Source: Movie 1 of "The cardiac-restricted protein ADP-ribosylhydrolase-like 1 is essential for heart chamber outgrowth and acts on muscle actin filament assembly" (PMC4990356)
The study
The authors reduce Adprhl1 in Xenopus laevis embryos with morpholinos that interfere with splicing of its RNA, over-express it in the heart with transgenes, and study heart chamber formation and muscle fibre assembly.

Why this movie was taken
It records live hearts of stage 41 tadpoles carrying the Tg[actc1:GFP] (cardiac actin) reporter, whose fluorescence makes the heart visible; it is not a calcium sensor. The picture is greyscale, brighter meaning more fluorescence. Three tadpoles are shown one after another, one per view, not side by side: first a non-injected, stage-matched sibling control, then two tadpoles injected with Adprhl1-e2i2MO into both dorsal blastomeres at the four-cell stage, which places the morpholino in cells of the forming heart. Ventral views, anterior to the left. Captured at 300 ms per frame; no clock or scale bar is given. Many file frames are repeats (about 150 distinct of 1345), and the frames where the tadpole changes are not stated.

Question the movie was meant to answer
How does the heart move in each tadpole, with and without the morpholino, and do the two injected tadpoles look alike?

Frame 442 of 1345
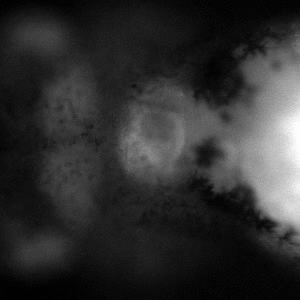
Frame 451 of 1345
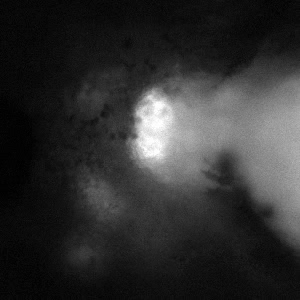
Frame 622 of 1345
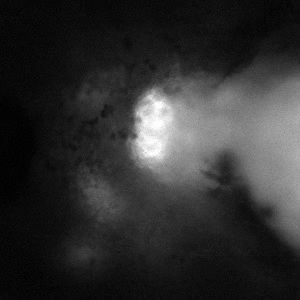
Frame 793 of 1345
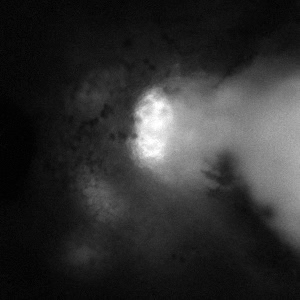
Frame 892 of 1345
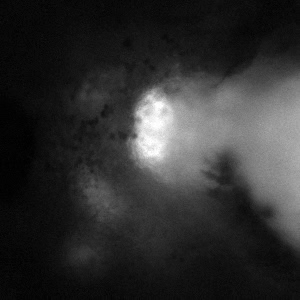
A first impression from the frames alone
Both injected hearts are small and solid-looking, not the enlarged thin sac expected if lost beating were the only fault. Seen: the control opens a broad ring-like cavity (frames 115, 442). Neither injected heart shows a broad cavity, and both keep a compact mass across the midline for about 15 s. Established: Xenopus tropicalis hearts that never contract because they lack Myh6 still loop and form dilated chambers [PMC2786259]. Inference: the morpholino may stop the ventricle wall from expanding, separately from stopping its beat. Tilt, missing venous return that leaves the chamber empty, or a hidden lumen would also fit.

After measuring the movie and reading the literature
Small, compact hearts after Adprhl1 knockdown: already reported
All three Adprhl1-depleted tadpole hearts on film look small and compact beside two control hearts, which the paper already reports; whether this is a fault separate from lost beating was not tested, because one of the two hearts in this movie still beats weakly and the film cannot show whether a cavity is inside.

The tests that would decide the causal claim were not possible: neither filmed heart was sectioned, and no movie shows a beatless heart with normal Adprhl1. What follows is a check of appearance.

A frog heart at stage 41 should be a ballooned ventricle, filling and emptying. The control is: its heart region spans about 81 by 117 pixels and a dark centre opens between bright walls. Both injected hearts (2 of 2) are compact bright bars or wedges, about 47 by 70 and 42 by 62 pixels, without a broad dark centre. With Movies 2 and 3 the count is 3 of 3 injected against 2 of 2 controls. I trust 'smaller' but no ratio: masks differed in kind, and a plain threshold, spoiled by gut glow, gave near-equal areas.

Two parts of the first reading need correcting. 'Solid-looking' is an appearance: near-saturated pixels hide structure, tadpole 2's left-right profile has a dip close to the control's weakest, and the section of another morphant shows thick myocardium round a reduced inner space, although the text says no clear lumen formed. And only 1 of 2 injected hearts is fully inert. Tadpole 3 moves its rims rhythmically, while tadpole 2 moves mainly in a patch behind the ventricle; the legend agrees.

The observation is the paper's own headline: small ventricles, failed outgrowth, no clear lumen, fewer surface cells, with these very tadpoles in S. Fig. 3. The group's later knockout repeats failed growth in inert hearts. Against a large size effect, the dissected stage 40 ventricle in Fig. 3I is only 2% shorter and 9% narrower than control.

That the wall fails to expand separately from lost beating is plausible but untested. For it, beatless Myh6-null frog hearts are dilated and thinner at stage 40, zebrafish lacking Tnnt2a have enlarged chambers, and morphants have actin and cell-shape defects at stage 33. Against it, the Myh6 comparison crosses species and those ventricles have very thick myocardium by stage 42; Adprhl1-mutant hearts that beat do become thin and dilated, so filling may matter; and the authors think the endocardial and outflow defects may be secondary to lost beating. Rescued ventricles that beat but stay small hint the other way, though partial rescue explains them.

Verdict: small and compact confirmed, solid unproven, already in the source paper. What is left is a comparison between published mutants that matched sections in one species would settle.

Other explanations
1. Secondary to absent beat and filling. The authors suggest the endocardial and outflow defects may be secondary, citing the Myh6 mutant, and that lack of beat may limit progenitor recruitment. Beating Adprhl1 mutants dilate, which fits. Against as sole cause: Myh6-null chambers dilate without a beat. RNA-rescued ventricles beat yet stay small, which also fits partial rescue. About 0.4 as main driver of smallness, overlapping with the best explanation. Untested here.
2. Hidden lumen: Fig 2M shows a myocardial ring with inner space, although the text says no clear lumen formed. About 0.8 that the hearts are not truly solid; 0 of 2 examined inside.
3. Tilt, oedema, optics: oedema, overlapping gut glow, near-saturation. Exaggerates solidity; smallness recurs in stains and Movie 2. About 0.1 as full explanation.
4. Nonspecific morpholino damage: mismatch morpholino normal, ventral injection little effect, CRISPR inert hearts resemble a primitive tube. About 0.05.

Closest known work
Nearest: PMC4990356 (source, opened): same hearts, same smallness, with histology; nothing observational is left as new. What it does not state is a small-versus-dilated contrast with other beatless hearts.
PMC7390403 (opened in passages): Adprhl1 CRISPR. Inert ventricles stay tube-like, growth 'completely failed'; most affected hearts beat and are small, thin-walled, later dilated. Same outgrowth failure; the beating class differs in wall and dilation.
PMC2786259 (opened in passages): Myh6-null X. tropicalis, no beat; chambers form, dilated and thin at stage 40, constricted endocardial lumen, 'very thick' ventricular myocardium without trabeculae at stage 42. Same inertness and endocardial collapse; opposite chamber size.
PMC2919470 (opened in passages): unc45b frog mutant, no heartbeat, oedema; no chamber shape in the passages read.
PMC10801847 (opened in passages): introduction states tnnt2a loss enlarges chambers.

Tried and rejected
Plain brightness thresholds gave near-equal heart areas because they leaked into gut glow; replaced by thresholds above local gut level, which lost same-method comparison with the control. 'Both hearts inert' rejected: tadpole 3 has coherent periodic rim motion. 'Solid' rejected as unproven: saturation, a small LR dip in tadpole 2, and sections with inner space. Splice or repeat artefact rejected: two clean cuts, 50 distinct frames each. Measuring lumen area from Fig 2 by script was not possible; figures are not in the sandbox.

